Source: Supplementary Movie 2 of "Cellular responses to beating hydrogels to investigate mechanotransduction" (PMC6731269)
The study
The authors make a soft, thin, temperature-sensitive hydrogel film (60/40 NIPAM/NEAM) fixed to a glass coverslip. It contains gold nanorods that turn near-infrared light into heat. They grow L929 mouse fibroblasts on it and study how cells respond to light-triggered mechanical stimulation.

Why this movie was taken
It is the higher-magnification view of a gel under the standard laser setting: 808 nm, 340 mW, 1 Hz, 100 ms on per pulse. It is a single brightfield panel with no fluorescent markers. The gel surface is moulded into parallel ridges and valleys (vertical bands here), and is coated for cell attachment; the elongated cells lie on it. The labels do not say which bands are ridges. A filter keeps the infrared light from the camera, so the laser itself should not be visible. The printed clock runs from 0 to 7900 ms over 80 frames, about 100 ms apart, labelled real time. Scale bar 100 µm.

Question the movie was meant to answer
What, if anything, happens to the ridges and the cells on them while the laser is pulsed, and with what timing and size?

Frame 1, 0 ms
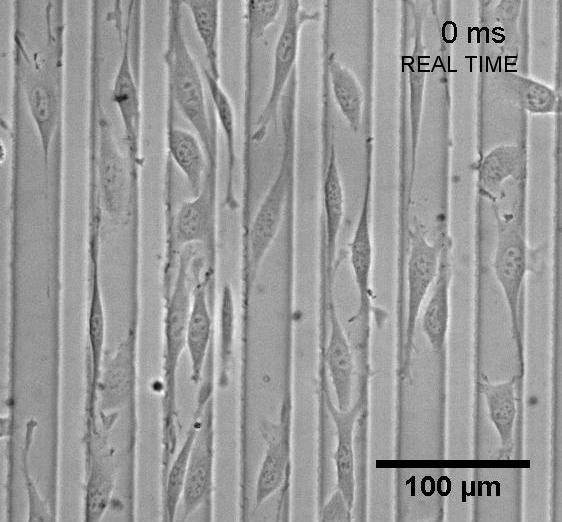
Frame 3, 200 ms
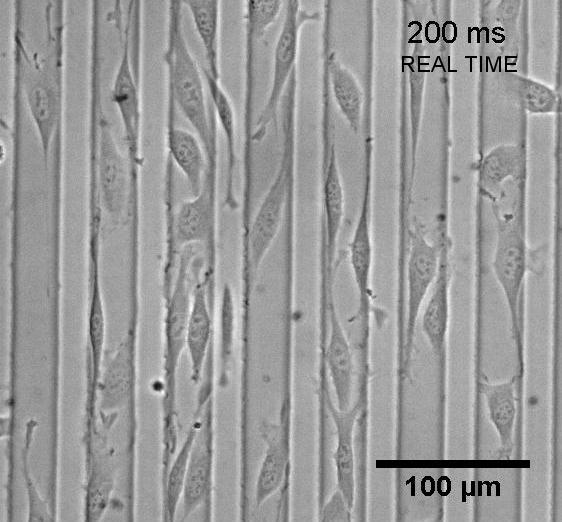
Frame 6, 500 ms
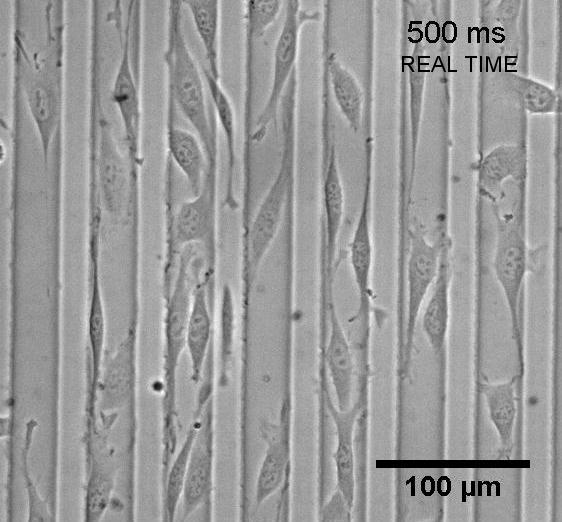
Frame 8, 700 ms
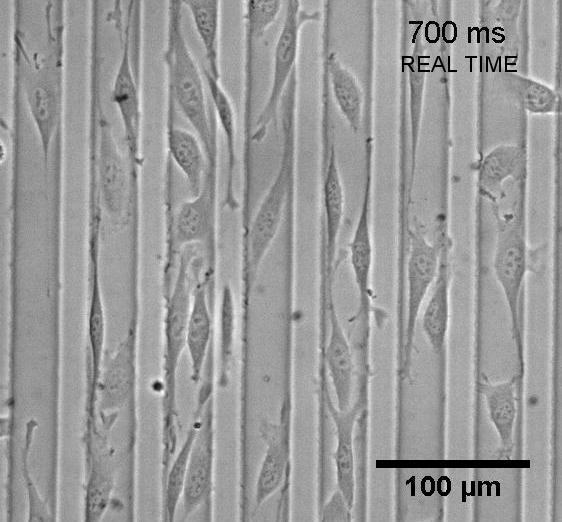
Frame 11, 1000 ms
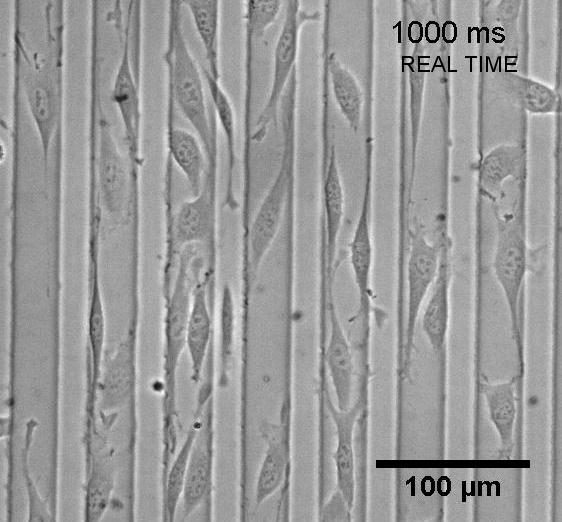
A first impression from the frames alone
Wall spacing and wall contrast follow different time courses; a small true narrowing may be hidden behind an apparent widening. In the tracked frames, wall contrast rises and then fades smoothly (time constant about 0.2 s). The dark edges instead move about 0.5 µm apart, are back by 200 ms while half the contrast remains, then lie about 0.15 µm closer than at rest at 300-400 ms and drift back. At 1000 ms the spacing has already changed by its full 0.5 µm while contrast is only about a third of its peak. One process driving both signals in proportion cannot give this. My inference is a fast component tied to laser-on heating (thermal refraction or wall tilt, seen as widening) plus a slower opposite one, perhaps real narrowing of the dehydrated gel that outlasts the pulse. The 0.2 s fade alone does not identify reswelling: heat spreading through water over a few hundred micrometres also takes around that long, and the spot size is not given here.

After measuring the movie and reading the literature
Ridges narrow while edge lines appear to widen
When the laser heats this ridged gel, the dark lines along each ridge briefly spread apart as if it widened, yet cells and debris on it move inward, so the widening is an optical effect over a small real narrowing that fades over several tenths of a second.

Two tests were not possible: no movie shows a heated gel that cannot collapse, and none has beads in the gel. The cause of the optical part is therefore untested. One measurement also goes against me and is given below.

The gel ridges are the broad bands, 31.6 µm wide at rest. Each pulse darkens the line inside each ridge edge. The first reader said that line spacing and contrast follow different time courses. They do. Spacing runs +0.61, +0.35, -0.08, -0.12, -0.11 µm from a cycle's first frame, while contrast runs about 25, 100, 62, 41, 27% of peak. A decomposition without edge thresholds gives the same open loop in 8 of 8 cycles. Frame 1 is out of phase, so onset should be read from frame 11.

What really moves? I removed the vertical fringe and followed cell and debris texture. It moves inward in 48 of 49 ridge-cycles at onset and 49 of 49 one frame later, by up to 0.24 µm per side near the walls; rest frames give 12 of 49. Adding the measured fringe change to still texture yields at most 0.026 µm. In Movie 2, then, the widening is optical and covers a real narrowing of about 0.5 µm. Movie 1 agrees in 7 of 7 cycles: texture goes inward while the edge reads outward.

Movie 3 resolves 10 ms steps in four pulses. Dark lines are already 0.31 µm apart at 10 ms, when ridge texture has not moved; it is inward by 20-30 ms in 4 of 4 and stays so. In Movie 1 motion also peaks a frame after contrast. The reader's slower, opposite component is thus supported, though it lags by tens of ms, not 300-400 ms. Against this, Movie 3 texture just outside the edge moves outward from 40 ms in 4 of 4 pulses, unexplained, and on-ridge motion is only 0.03 µm. Outside Movie 1's spot a smaller inward motion persists.

A sharper ridge flank would tighten the edge fringe in the observed direction, but refraction by temperature gradients is almost as likely.

The paper reports synchronised narrowing, not the widening or loop, in what I read. Its 4.35 µm is not present here: the edge change is 0.8 µm, while an imposed 4.3 µm is read as 4.45. Another field or gel may explain this. Opposite-signed optical and gel signals with several phases are known in heated pNIPAM films. What is left is a new case, and a caution about reading ridge width from brightfield lines.

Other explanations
1. One proportional process: rejected by the loop in 8 of 8 cycles and by Movie 3's early negative, late positive lobe, 4 of 4 pulses. One poroelastic material with several diffusion times remains allowed.
2. Real transient widening: against it, inward texture in Movies 1 and 2; for it, only Movie 3's wall-band outward reading, which comes after the dark-line peak and so does not match it. 0.05.
3. Fringe change faking inward texture: controls give 0.026 µm or less against 0.239. Rejected for Movie 2; a lens-like shift of texture by the ridge was not modelled.
4. Global refocus: ridge-centre texture contrast changes about 0 at +0 ms, 4% at +100 ms. Disfavoured for the early jump; edge-confined refraction is open.
5. Temperature alone: IR profiles fall over a few tenths of a second (Fig. 2l, Supplementary Fig. 7c), similar to the narrowing and slower than the widening. A temperature gradient could decay faster.
6. Codec, splice or laser leak: mean brightness flat; Movie 1 change is graded around the spot, 7-9 at centre, 1.4-2 at the sides, floor 0.6. Rejected.
7. Exposure averaging: cannot make the dark-line shift greatest in the partly exposed frame; a third profile is needed.

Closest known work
Nearest: PMC9059119 (passages opened): plasmonically heated micrometre-thick pNIPAAm film; water-index change within 1 ms, opposite in sign to the gel's, collapse in 1.5 ms plus a slower >20 ms phase, two-phase reswelling. Same: opposite-signed optical and gel signals, several phases. Differs: flat film, resonance readout, no ridges or cells.
PMC8206062 (passages opened): NIR-pulsed nanorod pNIPAM ribbons with shape hysteresis because temperature outruns volume. Differs: free bending ribbons.
PMC10498418 (passages opened): nanorod-actuated cell gels tracked with fluorescent beads, up to 5 µm, tens to hundreds of ms. Differs: beads, no edge fringe.
Left as new: in a ridged cell substrate, the brightfield edge line and attached texture move in opposite directions during the pulse, and this movie's narrowing is several-fold below the stated value.

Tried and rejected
My first reading that the real narrowing is simultaneous with contrast was withdrawn: Movies 1 and 3 show it lagging. Movie 3's edge narrowing as proof of real motion: withdrawn, since texture moves far less. Raw dark-minimum means: flat minima flip by about 0.2 µm, so medians and SVD were used. Large dark blob in Movie 3 as marker: it sits on a wall and follows the fringe; masking it did not remove the outward wall reading. Movie 1 edge gradient: coarse pixels blend fringe and edge (+0.18 then -0.16 µm), used for sign only. Fresnel model: plausibility only. Searches 27, 32, 33 added nothing closer.

